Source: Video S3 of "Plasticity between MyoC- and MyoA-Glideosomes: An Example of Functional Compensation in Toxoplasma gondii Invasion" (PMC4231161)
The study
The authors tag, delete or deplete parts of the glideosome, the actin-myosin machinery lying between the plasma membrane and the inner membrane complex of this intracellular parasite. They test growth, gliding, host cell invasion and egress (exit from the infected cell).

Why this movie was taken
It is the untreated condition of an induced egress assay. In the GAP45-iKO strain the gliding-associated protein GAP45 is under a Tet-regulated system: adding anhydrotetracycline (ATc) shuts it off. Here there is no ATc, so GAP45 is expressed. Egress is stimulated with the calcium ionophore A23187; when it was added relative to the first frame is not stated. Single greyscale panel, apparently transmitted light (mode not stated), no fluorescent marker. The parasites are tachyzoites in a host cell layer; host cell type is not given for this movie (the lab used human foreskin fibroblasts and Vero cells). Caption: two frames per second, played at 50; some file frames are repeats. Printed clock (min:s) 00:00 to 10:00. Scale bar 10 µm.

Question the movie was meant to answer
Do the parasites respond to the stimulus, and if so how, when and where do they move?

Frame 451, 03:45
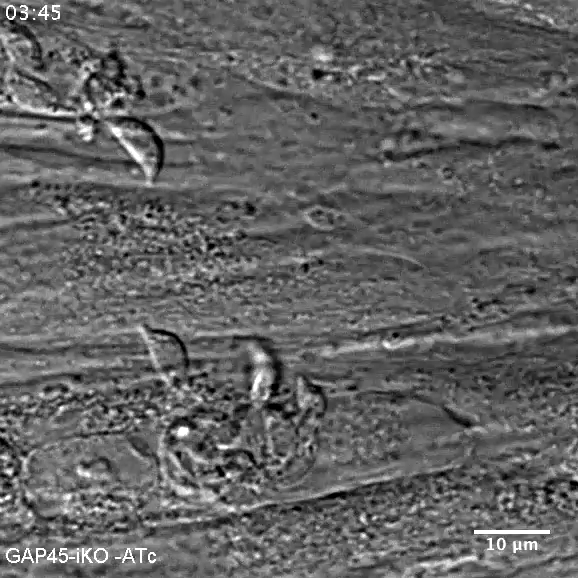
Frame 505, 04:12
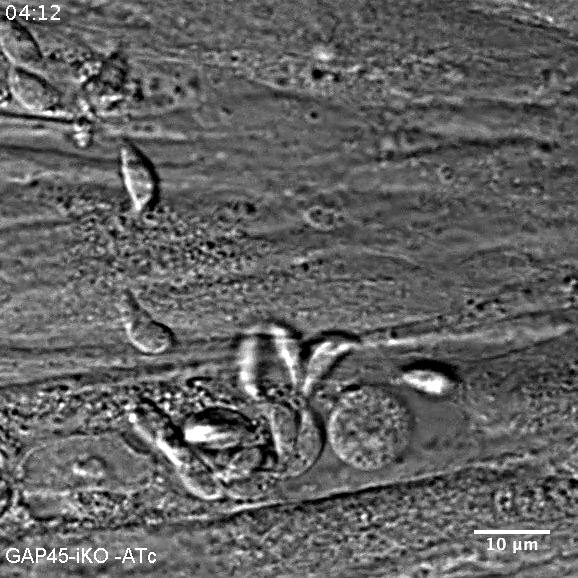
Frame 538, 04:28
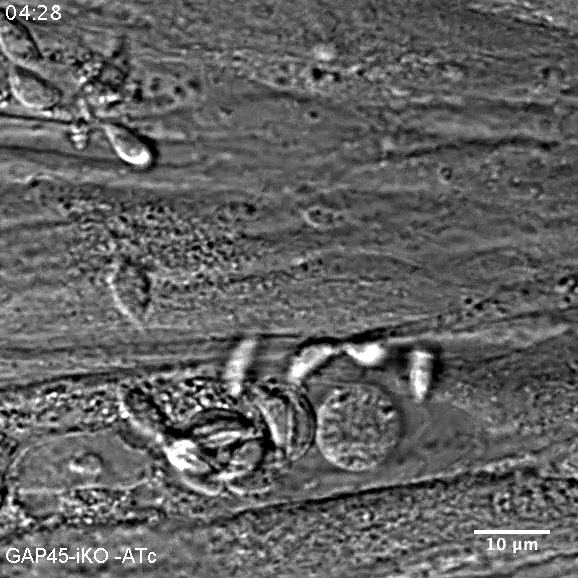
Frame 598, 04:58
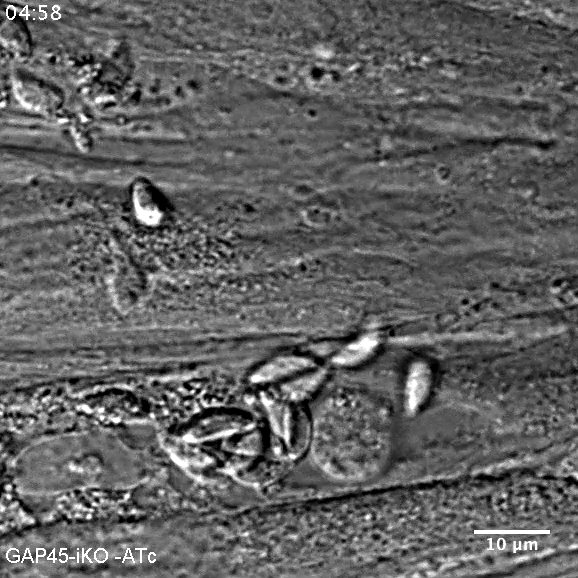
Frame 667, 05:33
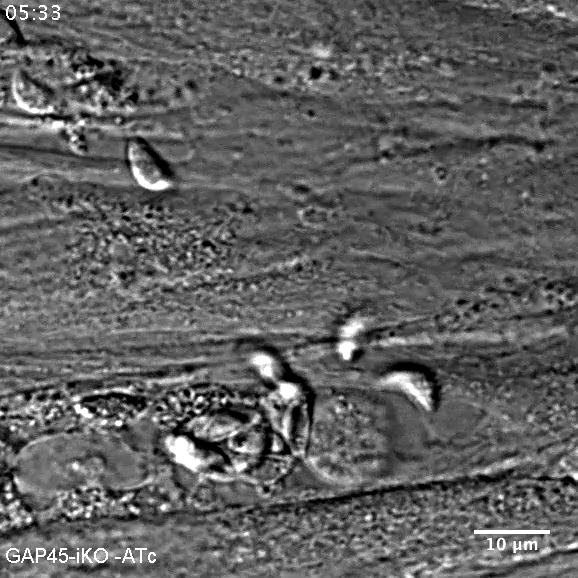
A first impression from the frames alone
The first parasite out probably re-invades within about 45 s, then becomes almost invisible. The tachyzoite pushes a narrow front past the neighbour's border, a kink stays at that border while the body passes, and the body is broad on the far side by 04:28. It then loses contrast until it merges with the granules by about 05:33. A constriction is an accepted sign of entry. What is less expected is that a parasite under ionophore should invade straight after leaving, and that no distinct new vacuole outline replaces it. The fading could mean immersion in host cytoplasm, movement out of the focal plane, gliding beneath the cell, or parasite permeabilisation.

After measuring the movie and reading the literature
Escaping parasite may re-enter the next cell
One Toxoplasma parasite that had just left its host cell under a calcium trigger squeezed across a fixed point at the next cell's border within about 45 seconds and then faded among that cell's granules, probably because it invaded it, although entry itself was not tested.

Entry into the neighbouring cell is not proven here: the deciding tests, a junction marker, antibody accessibility or a z-stack, cannot be run on an unlabelled single-plane movie. What is seen is that one tachyzoite leaving the lower vacuole crosses the neighbour's border, narrowed at a point that does not move while its body slides through. The tip is visible by frames 430-442, a dim narrow front lies past the border from about 454, and the body passes between about 496 and 529, some 16 s. The leading part has roughly half the contrast of the rear at frame 490.

Several measurements go against a simple reading. The passage widens from about 1.4 to 4.4 µm, so squeezing under a flat cell's edge is possible. Whole-body contrast is the same before and after crossing (147 and 147), so fading is a later step.

The fading is real and is not global defocus: the parasite sinks to the level of the granules. It does not simply vanish. It creeps inward, a smoother patch is present in most later samples, though not all, and an arc shows there near the end. That this is the parasite is inferred.

Of five other movies opened, two hold a somewhat similar event, one parasite each. The MyoC-KO parasite has a clear travelling waist but does not fade to background. The wild-type one fades almost to background, after first gaining contrast, but without a clear waist. So no second event repeats the whole sequence. In the GAP45-depleted movies too few frames were viewed to claim absence.

Invasion is the best reading, about 0.65; gliding beneath or between cells is the serious rival, about 0.24.

The paper uses these movies for egress only. Figures 7 and 8 measure egress in fixed cells and invasion by freshly released parasites, and the passages read do not mention re-entry. Biologically it is expected: an earlier paper already states, without showing data, that ionophore-stimulated mutants could glide and reinvade fresh cells, and entry through a static or capped junction with body constriction is established. What is left is one well-timed candidate for immediate transfer to the adjacent cell, in one parasite, and not a new phenomenon.

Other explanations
1. Gliding under the neighbour or between cells, about 0.24. For: wide shoulder along a cell border, unchanged whole-body contrast on crossing, gradual depth loss, WT parasite nearly lost. Against: it stops in place and the leading part is narrowed. Needs a z-stack; not excluded.
2. Shoulder marks exit through the source cell's own plasma membrane, about 0.07. For: the source cell is adjacent and cell outlines are not labelled; it applies to the MyoC-KO and WT cases too. Against: the leading part dims, whereas parasites in medium look bright.
3. Permeabilisation or death causing the fading, about 0.03. For: WT parasite rounds up before fading. Against: the main-movie body keeps moving inward. Needs a viability dye.
4. Global focus drift or display artefact, under 0.01: background texture steady. A local depth change is not excluded.

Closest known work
Nearest, opened in passages: PMC3514314, 2012: after A23187, CDPK3 mutants with delayed gliding 'were able to glide and reinvade fresh host cells normally (data not shown)'. Same: re-invasion after ionophore stimulation. Differs: mutant strain, no data, timing or fading. Left as new: only the timing and appearance of one example.
PMC5101828 (passages): entry through a static or capped tight junction scored by body constriction, within seconds. Differs: washed, spontaneously egressed parasites, no ionophore.
PMC6893294 (passages): freshly egressed parasites, junction and nuclear constriction. Differs: markers, no tracked immediate re-entry.
PMC8986705 (passages): ionophore egress in Neospora; no re-invasion in the passages returned.
PMC2563030 (opened for keywords): no match.
PMC9113570 (abstract opening only): lists re-invasion as part of the lytic cycle.

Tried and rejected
Global defocus and drift as cause of fading (steady texture). Repeated frames: none among kept frames, which are every third, so repeats between them are untested. A tight ring throughout (width grows to 34 px). Complete disappearance (patch in most samples and late arc; weakened by readings of 20-26 at frames 901 and 1093-1117). A second parasite on the border line after frame 961: no crossing seen. MyoC-KO contrast series: focus changes there (texture 10.9 to 6.5 and back), so it neither supports nor tests fading well. Searches on immediate re-invasion gave only general descriptions.

